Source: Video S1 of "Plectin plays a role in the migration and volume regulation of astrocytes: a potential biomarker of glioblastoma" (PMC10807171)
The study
The authors compare cultured astrocytes with and without plectin, and glioblastoma cell lines, looking at the water channel AQP4, the cytoskeleton, cell migration and cell volume.

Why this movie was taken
It belongs to the cell volume experiments, done on immortalized (p53-deficient) mouse astrocytes; the caption does not say whether this cell has plectin. The cell is loaded with calcein, a cytosolic dye whose fluorescence is used as a volume readout: it is dequenched when the cell contents are diluted. Left: DIC (transmitted light). Right: calcein in pseudocolour, probably dark/blue low and yellow/white high. The red line seems to mark the cell border, and white arrowheads mark places near it; the caption explains neither. Confocal, 1 frame per s, printed clock 0 to 119 s. By the methods, recording runs 30 s in iso-osmotic solution (300 mOsm), then 90 s after the switch to hypo-osmotic solution (200 mOsm); the switch is not labelled in the two frames seen. Scale bar 20 µm.

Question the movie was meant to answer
Does calcein fluorescence or the appearance of the cell change after the switch, and if so where and when?

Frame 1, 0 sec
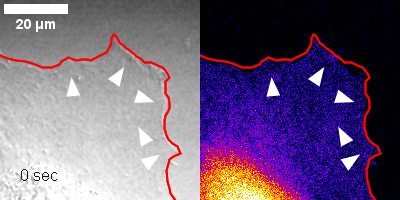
This is the spread edge of a cultured astrocyte, where the plasma membrane separates a crowded, protein-rich cytosol from the bath. Water crosses that membrane through the lipid and through any aquaporins present, including AQP4 if this immortalized line expresses it, and it follows the osmotic gradient within seconds. Inside, actin, microtubules and intermediate filaments, cross-linked by plectin where it is present, give the cell its shape and may affect how it swells. The coming drop from 300 to 200 mOsm should draw water in, dilute the cytosol and relieve calcein quenching. Thin regions, with much membrane per unit volume, could dilute fastest. In other astrocytes, swelling can be followed by ion and water loss that restores volume.

At 0 s the cell should be at iso-osmotic rest. Calcein fills it up to the border with almost no signal outside, so the membrane is intact and holding the dye. The signal is strong in the granular, probably perinuclear, cell body and weak in the smooth lamella. That gradient probably reflects thickness within the confocal section more than dye concentration, so only change over time will report dilution. The margin bows inward between pointed corners, as expected of an edge under tension between adhesions, though adhesions are not labelled.

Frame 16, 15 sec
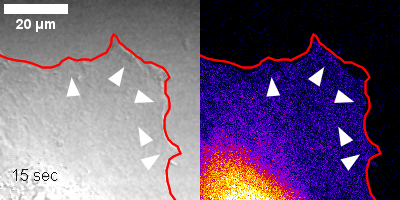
The astrocyte holds a steady volume over these 15 s, as expected if it is still in iso-osmotic solution. At osmotic balance, water keeps crossing the membrane both ways with little net flow, while ion pumping offsets the pull of trapped proteins and other impermeant solutes.

Calcein supports this: its signal stays strong in the cell body and weak in the lamella, with no rise or fall beyond pixel noise. The dye is therefore not being measurably diluted, leaked or bleached, although a very small change in the dim lamella would be hard to detect. The lamella also keeps its pointed corners and inward-bowed margin in DIC, so tension and adhesion are probably balanced too. The red outline does not move, so it cannot itself report swelling; the evidence is that the DIC and calcein edges stay in place beside it. Nothing yet distinguishes the arrowheaded regions by a change over time, making this a usable baseline for the switch.

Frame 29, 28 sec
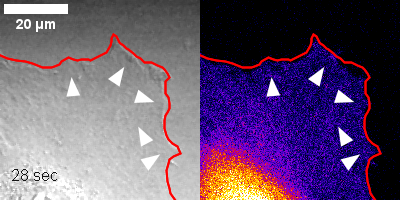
The astrocyte is still in volume balance up to the last seconds before the scheduled switch, so water influx and efflux probably remain matched. Calcein keeps the same steep fall from cell body to lamella, and its signal by the arrowheads varies only as much as the noise between neighbouring frames. No dilution front spreads inward from the border, and no dye appears in the bath, so the membrane still holds its solutes.

The DIC margin keeps its corners and bowed edges, and the faint relief just inside the upper corner is no stronger than earlier in the baseline, so there is no sign of a new ruffle or local thickening there. Transmitted light starts to fall over cell and bath together from about 26 s, which the cell cannot cause and which may mark the start of fluid handling. This extends the baseline to 28 s, with calcein drifting by less than about 2% from bleaching or leakage.

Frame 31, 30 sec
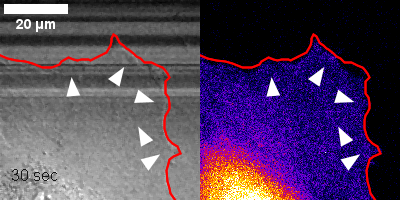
The astrocyte is probably meeting the first hypo-osmotic solution now, but it has not measurably swollen. DIC develops bands running straight across both cell and bath at 30 s, with a weaker trace at 29 s. A cell cannot make that pattern; fluid addition disturbing the transmitted light fits it, and fits the scheduled switch.

Calcein keeps its level and its fall from cell body to lamella, including beside the arrowheads, so the cytosol is not yet detectably diluted and the membrane still holds the dye. A short lag is expected: the new solution must mix and reach the membrane before the osmotic gradient builds, and water must then enter long enough to dilute the dye. Granules near the cell body stand out more sharply in DIC without moving, but they do so as the transmitted light falls and that bright region stops being overexposed, so this does not report organelle swelling.

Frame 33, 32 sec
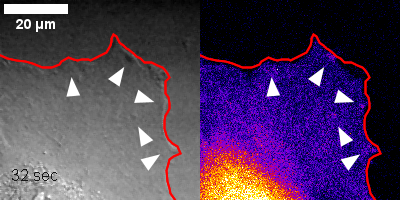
The astrocyte is probably starting to take up water across its whole spread lamella. Calcein there rises by about 11% between 30 and 31 s and stands about 16% above its iso-osmotic level at 32 s, and it rises on the flank of the cell body too, while the bright centre of the cell body falls slightly. Water entry could do this by relieving quenching and by thickening the lamella, and in cultured astrocytes calcein is used to read swelling over just such a window, the first 7 to 9 s after the switch (PMC3321040). A focus shift as the fluid disturbance clears could contribute, because centre and flank change in opposite directions.

On top of this general rise, faint brighter calcein patches form at the arrowheads by 32 s, four close to the border and one further in; they are not distinct at 30 or 31 s. Uneven membrane-cortex attachment or aquaporin density could explain why they are local, but neither is labelled. DIC relief beside the upper patch has returned nearly to its earlier strength after the optical disturbance, so it does not yet show thickening there. The patches must persist to count as local swelling. The border itself has not advanced.

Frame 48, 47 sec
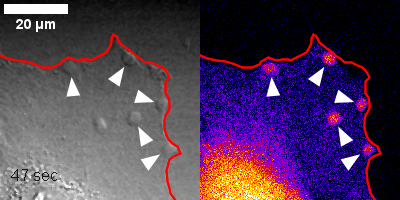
The astrocyte is responding to water entry by blebbing: cytosol pushes the plasma membrane into small domes, probably where its attachment to the actin cortex gives way. The 32 s patches become distinct rounded structures at all five arrowheads by 34 s. They swell to about 4 µm by 37 to 39 s, then mostly hold their size; the inner and upper ones brighten a little more to about 45 s, while the leftmost is already dimming by 47 s. In hamster epithelial cells, dilution to a similar strength also raises blebs within the first minute (PMC7750460). Pressure inside is probably now balanced by membrane tension or a rebuilding cortex.

Calcein fills the domes, several of which have rounded DIC outlines, so they are not dye-excluding vacuoles, and no dye escapes. The lamella around them peaks at about 18% above its iso-osmotic level near 34 s, then sinks back to it by about 43 s and slightly below by 47 s. The blebs shine about five times brighter than that lamella, so their signal probably reflects thicker cytosol far more than dequenching. The cell-body flank stays about 20% up while its centre is about 9% down, which fits swelling and dilution there but also a change of shape or focus. The inner bleb lies well inside the border, probably on the upper surface. The DIC oval crossing the lamella lacks calcein and drifts, so it is probably a floating particle.

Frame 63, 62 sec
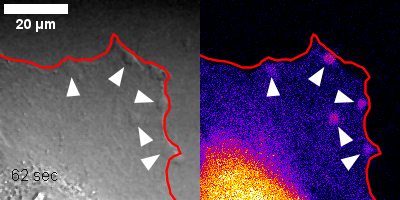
The astrocyte is withdrawing its blebs: domes that grew within about 5 s now flatten over more than 10 s, each on its own schedule. The leftmost bleb fades furthest, to about a quarter of its peak calcein excess by 62 s, and the lower-corner bleb follows at rather more than a third. The inner one gradually loses its DIC outline from about 57 s and, like the side bleb, has dropped to about half. The upper bleb lasts best, though it weakens too.

This staggered loss argues against bleaching or a single focus shift as its cause. No dye appears in the bath, so cytosol probably flows back into the cell rather than escaping. In other cells a cortex reforms under the bleb membrane after 10 to 30 s of growth and is then drawn back, probably by myosin, over a minute or two (PMC4632591); the slower return here fits that order, though both phases are quicker.

Meanwhile calcein in the lamella keeps sinking, to about 10% below its iso-osmotic level, and the raised flank of the cell body declines slightly. That could reflect ion and water loss lowering pressure, but thinning of the lamella or a focus change would look the same. The pressure balance inferred at 47 s was therefore brief.

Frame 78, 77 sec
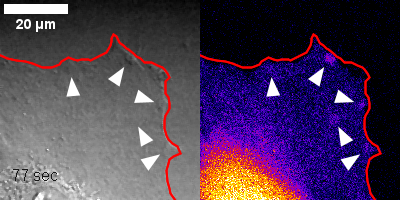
The astrocyte has withdrawn most of its blebs while presumably still in hypo-osmotic solution, so the cell itself, rather than removal of the stimulus, is probably ending the response. The inner and side blebs dim and shrink in place, mostly between 62 and 70 s, and with the leftmost and lower-corner ones keep only about a sixth of their peak calcein excess by 77 s. The upper bleb dims more slowly but steadily, to about a third of its peak at 77 s, as its dark DIC hollow flattens beside a persisting edge ridge.

This spread in timing favours local repair of the cortex at each site, probably by actin and myosin, although neither is labelled. Calcein in the lamella stops falling at about 70 s, some 13% below its iso-osmotic level, while the flank of the cell body stays about 15% above and its centre about 5% below. The sum over the imaged part of the cell, about 10% up at its height, is back within 1% of where it began. This is compatible with water leaving again, but one optical section through a cell that may have changed shape or focus cannot prove volume recovery. No dye spills into the bath.

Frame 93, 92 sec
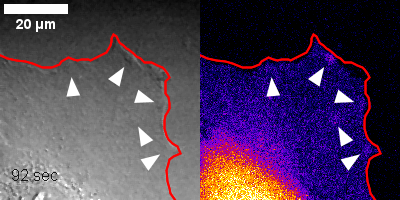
The astrocyte is settling into a quieter state: the last blebs retract only slowly, and no new ones form, although the bath is presumably still hypo-osmotic. Pressure on the membrane is therefore now probably held by its attachment to the cortex. That could come from a repaired, stiffer cortex, from falling pressure as ions and water leave, or from both.

Calcein in the side bleb fades almost into the lamella by about 87 s. The inner, lower and leftmost sites keep faint traces, roughly a tenth to a seventh of the peak excess, which are hard to see in one frame but hold up over many. The upper site remains a small dye-filled patch beside its DIC ridge and still weakens, from about a third to about a quarter of its peak, so its withdrawal has slowed rather than stopped.

The lamella and cell body now hold steady, and the border stays put. Their calcein has not returned to the iso-osmotic pattern: the lamella stays about 12% dimmer and the cell-body flank about 14% brighter. Local shape has largely recovered, but the cell may be resting in a slightly different overall shape, unless the focal plane has moved.

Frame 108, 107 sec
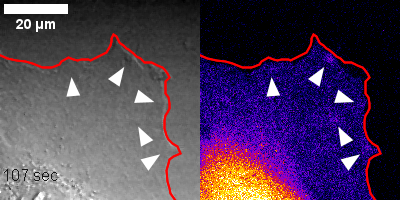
The astrocyte has reached a quiet plateau: over these 15 s no bleb forms or regrows, although the bath is presumably still hypo-osmotic. The cortex therefore probably now holds the membrane at the sites where it gave way, and the pressure no longer exceeds what that attachment can bear.

Calcein still marks the small patch beside the DIC ridge at the upper corner, at about a fifth of its peak excess. It may still be weakening very slowly, so a bleb in the last stage of retraction is as likely as a lasting fold or thick actin-rich edge holding a little extra cytosol. The inner and lower-corner sites keep faint traces that flicker from frame to frame but are level on average, so they are remnants rather than new blebs.

The cell body and lamella keep the calcein levels they settled to by about 70 s, and the border stays in place. Either the cell's volume is nearly steady, or any slow recovery is too small for this readout; the frames cannot separate the two.

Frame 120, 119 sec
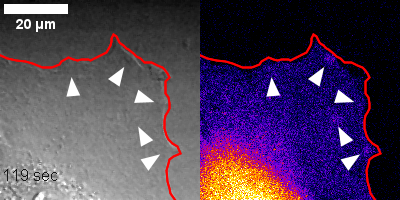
The astrocyte holds its plateau to the end of the recording. About 90 s into presumed hypo-osmotic exposure, the cortex still holds the membrane without new blebs. Calcein in the patch beside the upper DIC ridge fades a little more, so that bleb is probably still being drawn in, while the traces at the inner and lower-corner sites stay level on average, which suggests slightly thicker cytosol left behind rather than renewed swelling.

The cell's clearest response was therefore local and brief: calcein-filled blebs appeared in the lamella within seconds of the scheduled switch, were near full size by about 37 to 39 s and had largely withdrawn by about 80 to 90 s. Their timing fits water entry raising pressure faster than weak cortical sites could bear, followed by cortical repair, a modest pressure drop, or both. A weaker response spread through the cell: lamella calcein rose by up to 18% within about 4 s, was back at its starting level by about 43 s and ended about 11% below it, while the cell-body flank stayed about 15% brighter and its centre, partly saturated, about 4% dimmer. The early rise fits swelling, but the opposite later shifts point to a change of cell shape or focus, so volume cannot be read from them. With plectin status unknown, the blebbing cannot be tied to plectin here.

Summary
The astrocyte's membrane lets water follow the osmotic gradient, while its attachment to the actin cortex resists the pressure that results. Calcein and the DIC margin stay steady through the iso-osmotic baseline (0 to about 30 s). DIC bands crossing cell and bath, strongest at 30 s, probably mark fluid addition. Calcein then rises through the whole lamella, by about 11% at 31 s and 18% at 34 s. By 32 s faint local patches appear on top of this, and by 34 s they are distinct, rounded, dye-filled blebs at all five arrowheads. The blebs reach about 4 µm by 37 to 39 s, then mostly hold their size to about 47 s. Water entry probably raised pressure until weak membrane-cortex attachments gave way. The lamella returns to its starting calcein level by about 43 s and settles some 12% below it by 70 s. The cell withdraws its blebs one by one, mostly between 47 and 80 s, leaving faint traces and a slowly fading patch beside the upper DIC ridge to 119 s. Cortical repair, falling pressure, or both could explain this; neither was measured. No dye visibly escapes, the border stays put, and no new blebs form.

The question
Yes: calcein and the cell's appearance both change within about 1 to 4 s of the scheduled switch. Locally, the cell forms calcein-filled blebs at five sites in the lamella, four close to the border and one about 10 µm inside it, several with matching DIC outlines. Compare 30 s (none), 47 s (all five), 92 s (nearly gone) and 119 s (faint remnants). Cell-wide, lamella calcein rises by up to 18% and falls again; the cell-body flank rises by about 20% and stays about 15% up, while its partly saturated centre dims by about 9% and partly recovers. The early rise fits swelling, but the opposite changes in different parts mean cell shape or focus also matter, so swelling and volume recovery are not measured here. The blebs' signal, about five times that of the lamella, probably reflects thickness more than dequenching. Without a labelled switch or an iso-osmotic control, osmotic cause is likely but unproven.

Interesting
1. Five blebs appear almost together, yet only at scattered sites in the thin lamella. These may be spots of weak membrane-cortex attachment, or of fast water entry. Confidence: high in the pattern, low in the cause. Test: image a membrane marker, actin, phosphorylated ezrin and AQP4 before and during the switch, in cells with and without plectin, and include an iso-osmotic addition.

2. The blebs grow in a few seconds but retract over tens of seconds, each on its own schedule, with half their signal lost between about 57 s (leftmost) and 67 s (upper), under presumably continued hypo-osmotic exposure. Hamster epithelial cells in a similar dilution also bleb within a minute and retract the blebs within 5 min (PMC7750460). This suggests local cortical repair, perhaps by actomyosin. Confidence: high in the timing, moderate in the mechanism. Test: follow actin and myosin II at blebs, and block myosin, actin assembly or, separately, volume-regulated anion channels.

3. Calcein in the lamella rises and falls within about 12 s and then drops below its start, while the cell-body flank stays raised and the blebs shine far above both. If thickness, shape or focus drives much of this, calcein in one optical section could mislead as a volume readout, and the region chosen would decide the answer. Confidence: high in the pattern, moderate in the cause. Test: take fast z-stacks with a second cytosolic dye that does not self-quench, and compare ratios.

